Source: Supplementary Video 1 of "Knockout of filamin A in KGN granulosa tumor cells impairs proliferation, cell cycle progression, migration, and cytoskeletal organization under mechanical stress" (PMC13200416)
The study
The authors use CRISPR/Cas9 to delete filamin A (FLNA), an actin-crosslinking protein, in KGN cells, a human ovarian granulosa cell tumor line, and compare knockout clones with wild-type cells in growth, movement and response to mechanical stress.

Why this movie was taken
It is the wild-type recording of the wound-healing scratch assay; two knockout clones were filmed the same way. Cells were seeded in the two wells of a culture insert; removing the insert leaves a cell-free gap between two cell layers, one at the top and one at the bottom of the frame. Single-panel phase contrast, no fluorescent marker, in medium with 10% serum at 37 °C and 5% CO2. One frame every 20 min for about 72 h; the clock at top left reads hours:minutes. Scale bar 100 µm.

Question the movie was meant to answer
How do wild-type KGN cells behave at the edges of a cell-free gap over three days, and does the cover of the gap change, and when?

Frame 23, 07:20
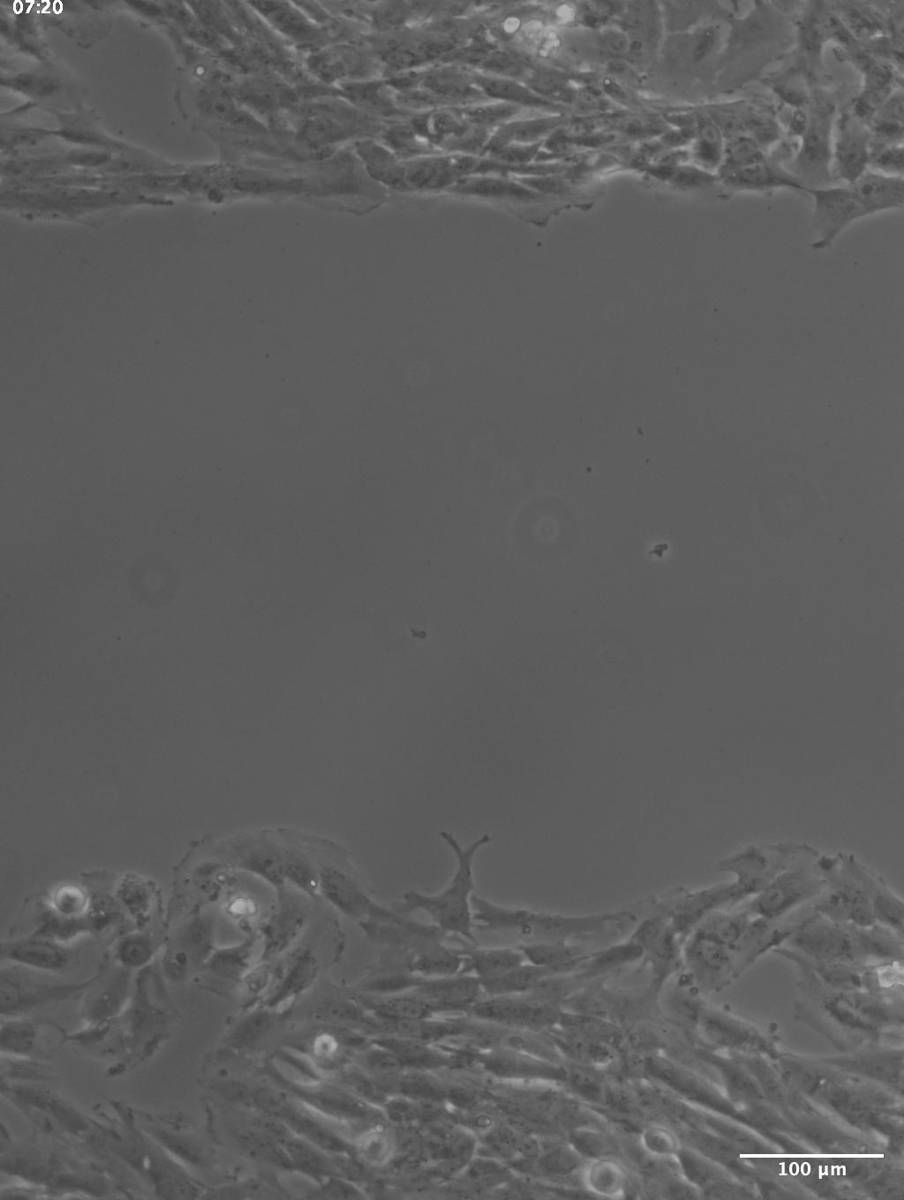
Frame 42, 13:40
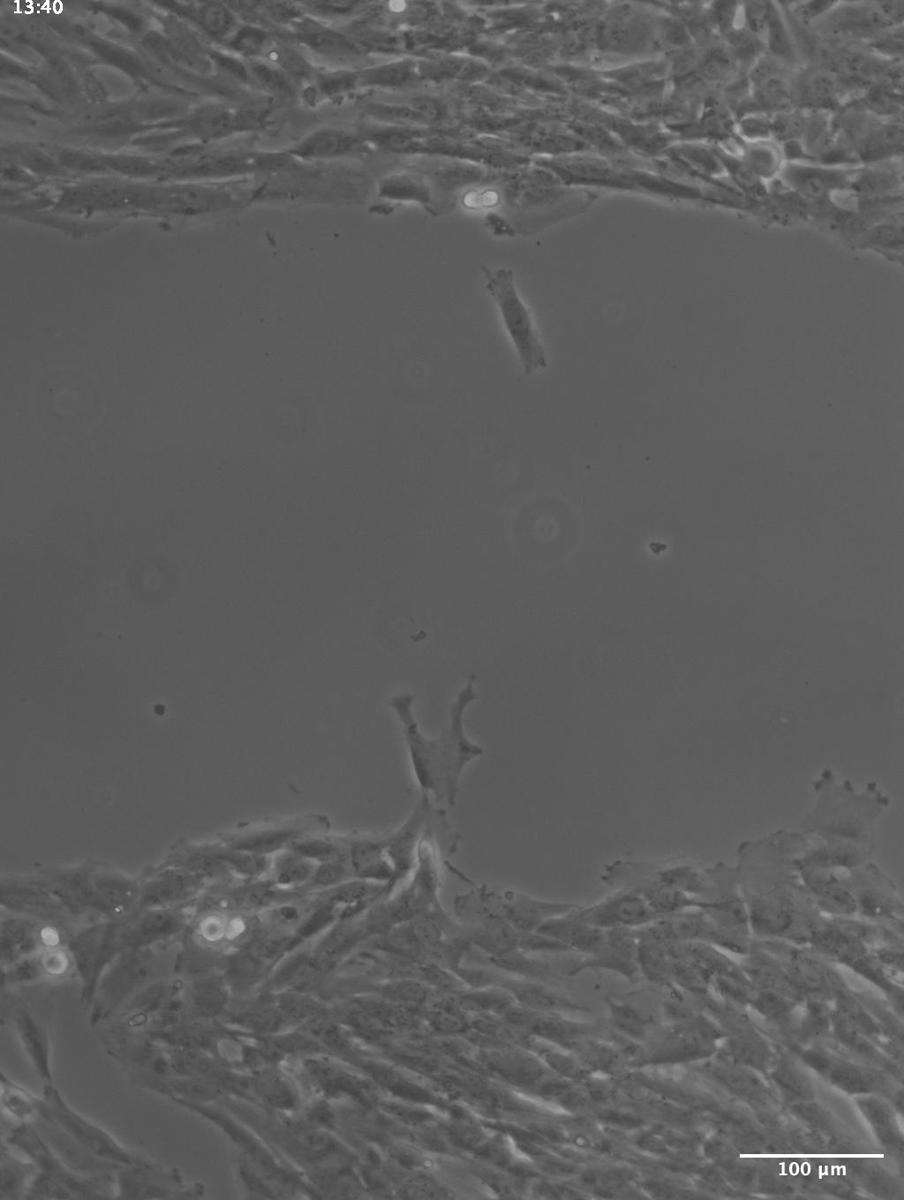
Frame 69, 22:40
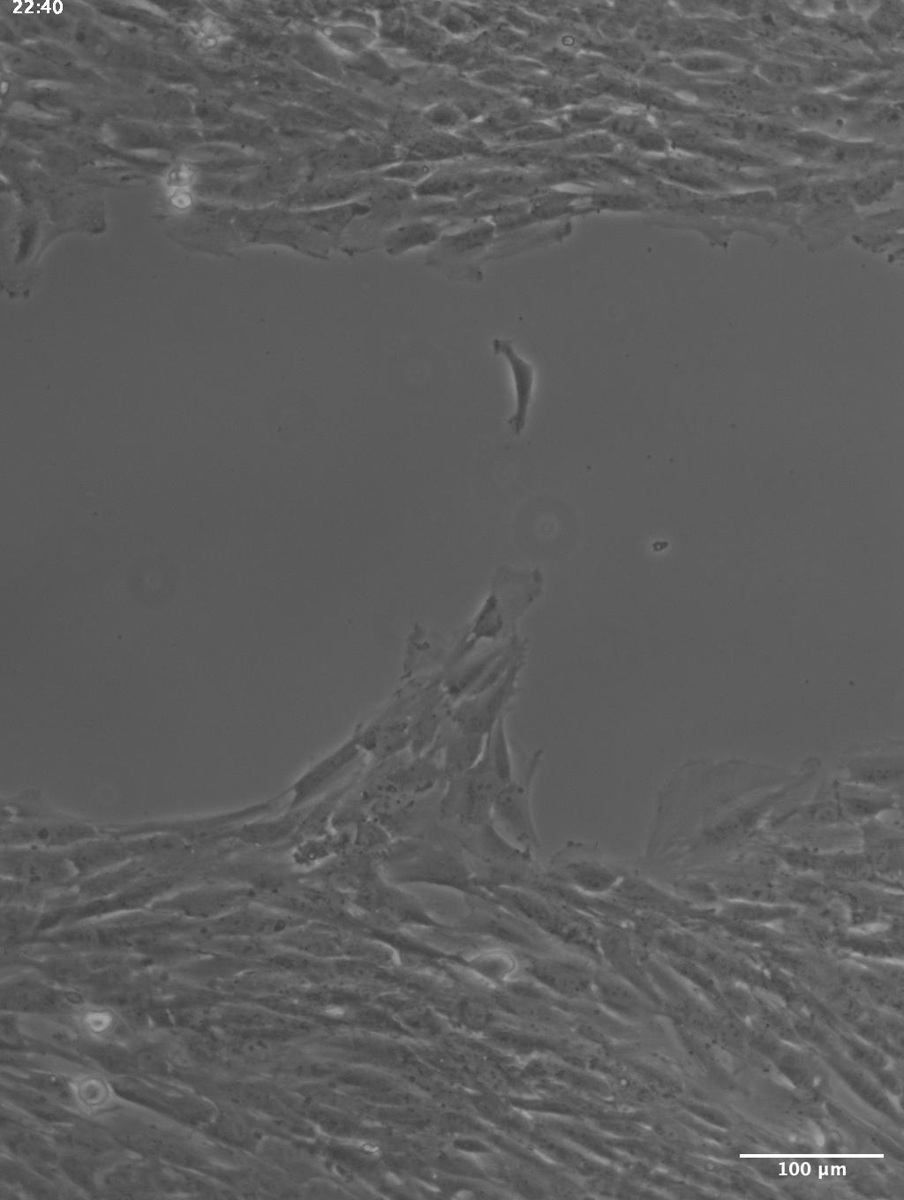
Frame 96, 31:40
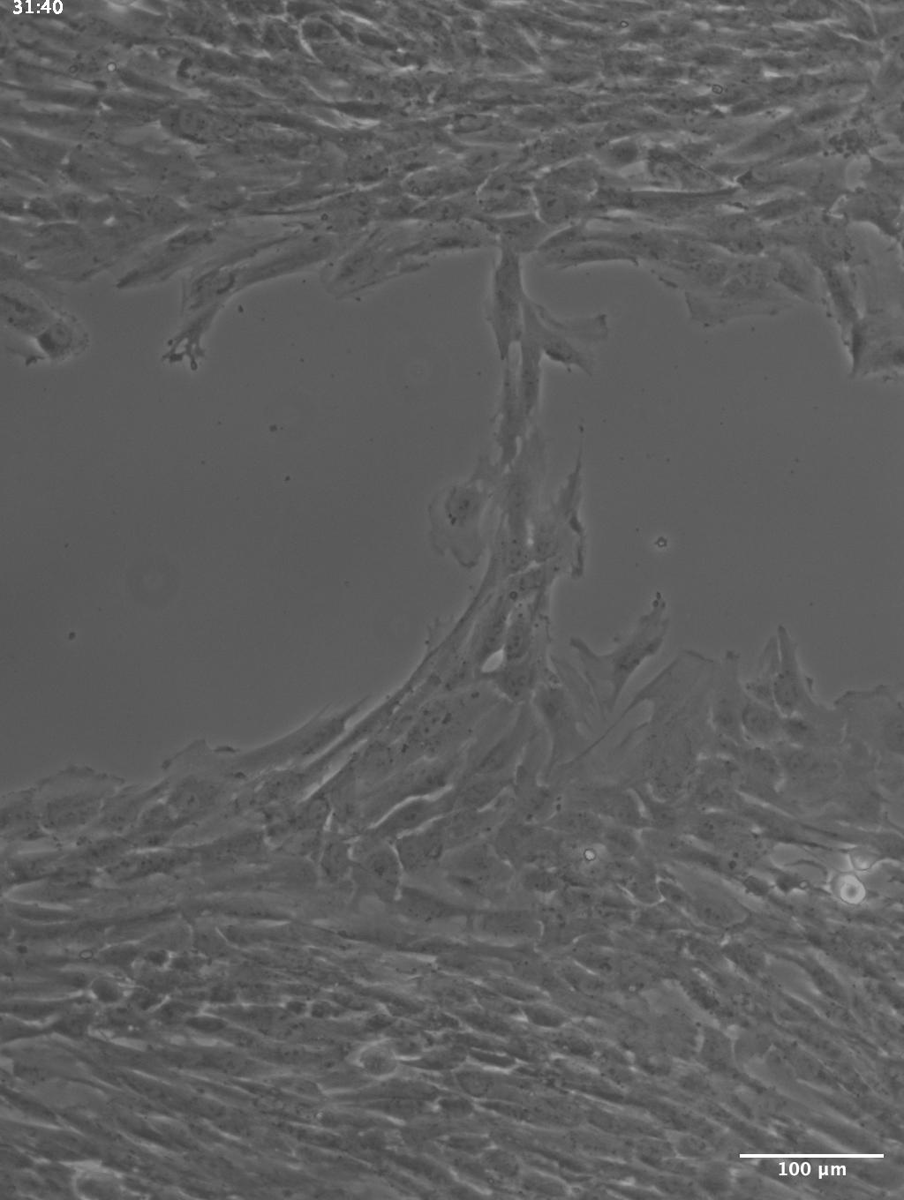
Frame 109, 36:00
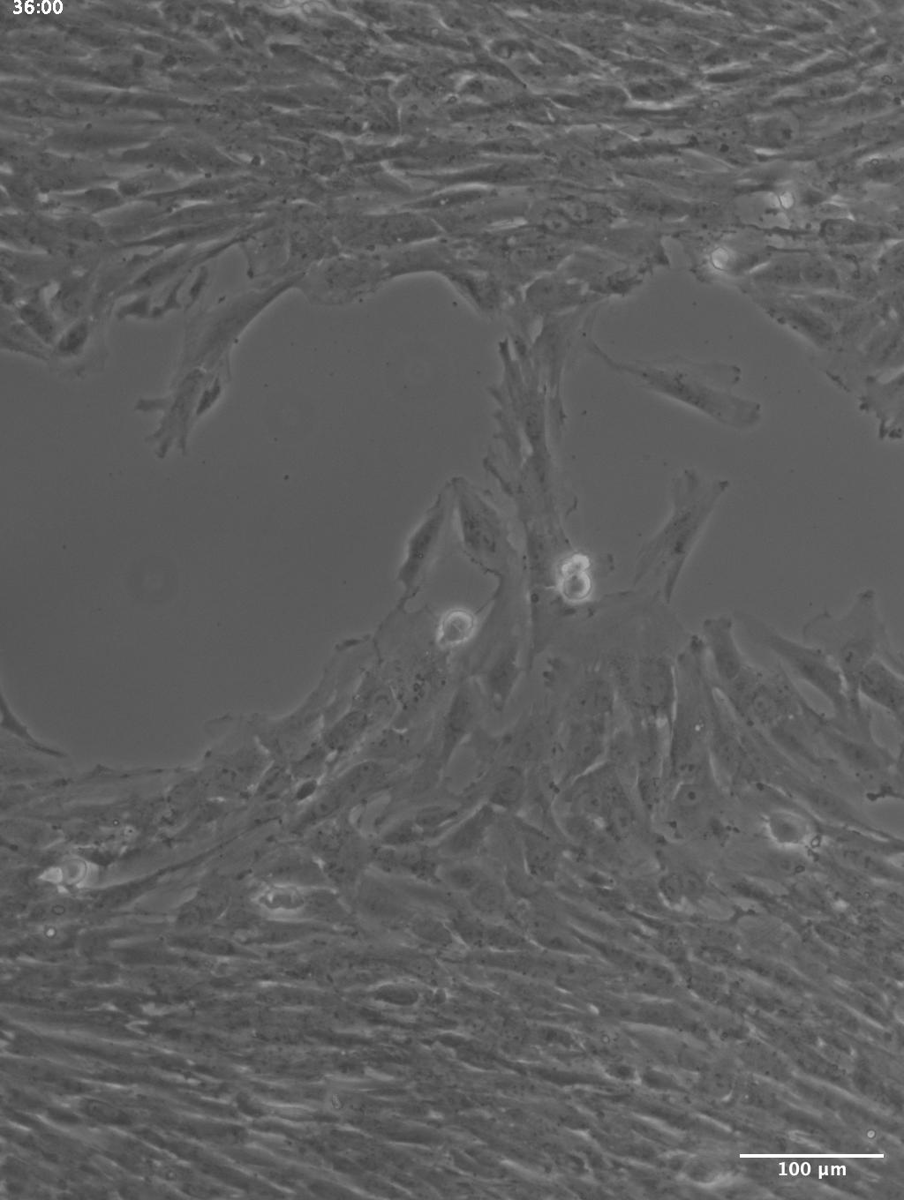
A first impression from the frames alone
A nearly parked solitary cell starts crawling after a neighbour touches it. After detaching (about 13:00), this cell, then one of its apparent daughters, stays elongated across the gap but is displaced only about 50 µm by 22:40. An upper-border cell reaches it at about 23:40, and by 26:20 it has moved roughly 100 µm further into the gap. These distances are rough readings from the contact sheets. The order (parked, touched, leaves) suggests contact-stimulated migration or contact inhibition of locomotion restoring polarity, instead of free space alone driving invasion. Contact repolarisation is known in other mesenchymal cells. Here it is inferred from one cell that had also divided a few hours earlier.

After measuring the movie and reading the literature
Lone cell turns round after touching a neighbour
One lone cell touched a border cell, turned round and ran about 120 µm into the gap, but the three other contacts or separations followed in that movie gave no run, and lone cells often turn round without touching anything, so contact is not shown to be the cause.

The decisive test speaks against a contact cause for the turn: 10 of 13 isolated wild-type KGN tracks that made a leg of at least 20 µm reversed without touching another cell. The test that would settle the matter, speed aligned to first contact in many cells, could not be run because cell identity is lost when outlines merge. What remains is one striking event.

The cell left the upper border at about 13:00 and gained 52 µm in seven hours, yet its path speed was 21 µm/h, ordinary for an isolated wild-type cell. It shuttled rather than parked. It divided at about 19:30; the upper daughter rejoined the border. The lower one crept 46 µm back towards the border in the 100 min before contact, while a border cell extended towards it. They met at 23:20. At 24:00-24:20 a lamella opened on the far side, the body reversed and the cell covered 120 µm in 140 min (51 µm/h, directness 0.93), drawing the junction into a thread that broke at about 26:00. Drift and repeated frames are excluded.

The turn is ordinary; the length of the run is not. None of 472 overlapping windows from isolated wild-type cells reached 100 µm in 140 min (maximum 79 µm), and uncontacted reversals were followed by at most 78 µm. That comparison uses another, sparser dish and loses fast cells when they collide.

The order of contact, far-side protrusion while joined, and separation matches contact inhibition of locomotion in neural crest (PMC4552721). I give it about 45% for this event, against 35% for a chance reversal and 15% for guidance by the approaching lower stream. Only the order is seen; cause and mechanism are untested.

Against a rule: 1 of 4 episodes gave a run. Departure at frame 39, separation from the sister at 65 and re-contact at 87-89 gave slow drift, return to the border, and joining of the bridge. The cell reversed again at 82-83 with no clear contact. In wild-type random motility, speed after separation equalled that of long-isolated cells (p=0.91, n=9 and 17) and direction was about chance (8 of 15 away). KO 32 showed a borderline speed difference (p=0.054) but none in net displacement.

Fig. 5, the passages read and Supplement 1 give cover, pooled tracks and mean speeds, not contacts. This is an unreported single example of a known kind, possibly coincidence.

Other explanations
1. Spontaneous reversal coinciding with contact: about 35%. For: 10 of 13 eligible isolated WT tracks reverse uncontacted; this cell did so itself before and after. Against: their post-reversal runs were 5-78 µm against 101-123 µm here with the same measure, and the new lamella faces away from the contact.

2. Attraction or guidance by the approaching lower stream: about 15%. For: the run heads towards it as its leader closes in. Against: the cell moved away from the same stream at 66-71 and passes to one side of the wedge. Untested.

3. Recovery of motility after division: about 5% as sole cause. It divided about 4 h before contact but was already moving 27 µm/h before it.

4. Pushing or recoil of the tether: unlikely. The tether thins as the cell leaves, so it can only pull back, and a lamella leads.

5. Drift or repeated frames: excluded. Swapped identity: followed frame by frame through 66-82, small uncertainty at 71-73 where the two cells abut.

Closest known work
Nearest, PMC4552721 (opened, passages): in colliding migratory neural crest cells active Rac1 rises and protrusions form opposite the contact while cells are still joined, before the junction breaks. Same order as here. Differs: neural crest, many collisions, molecular evidence.

PMC4398973 (opened, passages): Drosophila haemocyte CIL with staged speed changes and tension across a transient adhesion. Differs: cells slow first, lamellae retract before new protrusions, and stages last minutes.

PMC2913244, PMC3773336, PMC4761371, PMC10889191 (search result only): contact-dependent polarity, a collision assay, reviews.
KGN papers PMC12930786, PMC3498304, PMC10029233 (abstract openings only): none shown to describe collision responses.

Left as new: only that one KGN cell shows this order; no new principle.

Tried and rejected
- 'Parked cell': rejected.
- Reversal as a sign of contact: rejected; 10 of 13 eligible isolated WT tracks (43 of 69 overlapping windows) reversed uncontacted. The same measure gives cosine -0.98 and 101 µm at frame 71 in the main movie, so it detects the known case. Its limits: centroids shift with shape, eligible tracks need 13 isolated frames, contact is judged by segmentation.
- General speed-up after separation: WT mean 28 vs 22 µm/h (medians 21 vs 22), p=0.91; KO 32 16 vs 10, p=0.054 (a hint in the direction of a speed-up, but net displacement p=1.0); KO 33 n=3 vs 7, p=0.27. WT speed in the 2 h before merging was 23, likewise ordinary.
- Direction after separation: 8 of 15 away in WT, about chance. Weak test: halo segmentation, separations not first touches.
- One fast WT departure (frame 37, 79 µm, 78 away) checked by eye: its lamella already faced away at 33, so contact timing is unclear.
- Uncontacted WT comparison in the scratch movie: former wedge leader, frames 103-113, about 21 µm/h, rough reading.
- Automated tracking of the main cell failed where it merges with neighbours (63-65, 73-76); read by eye.

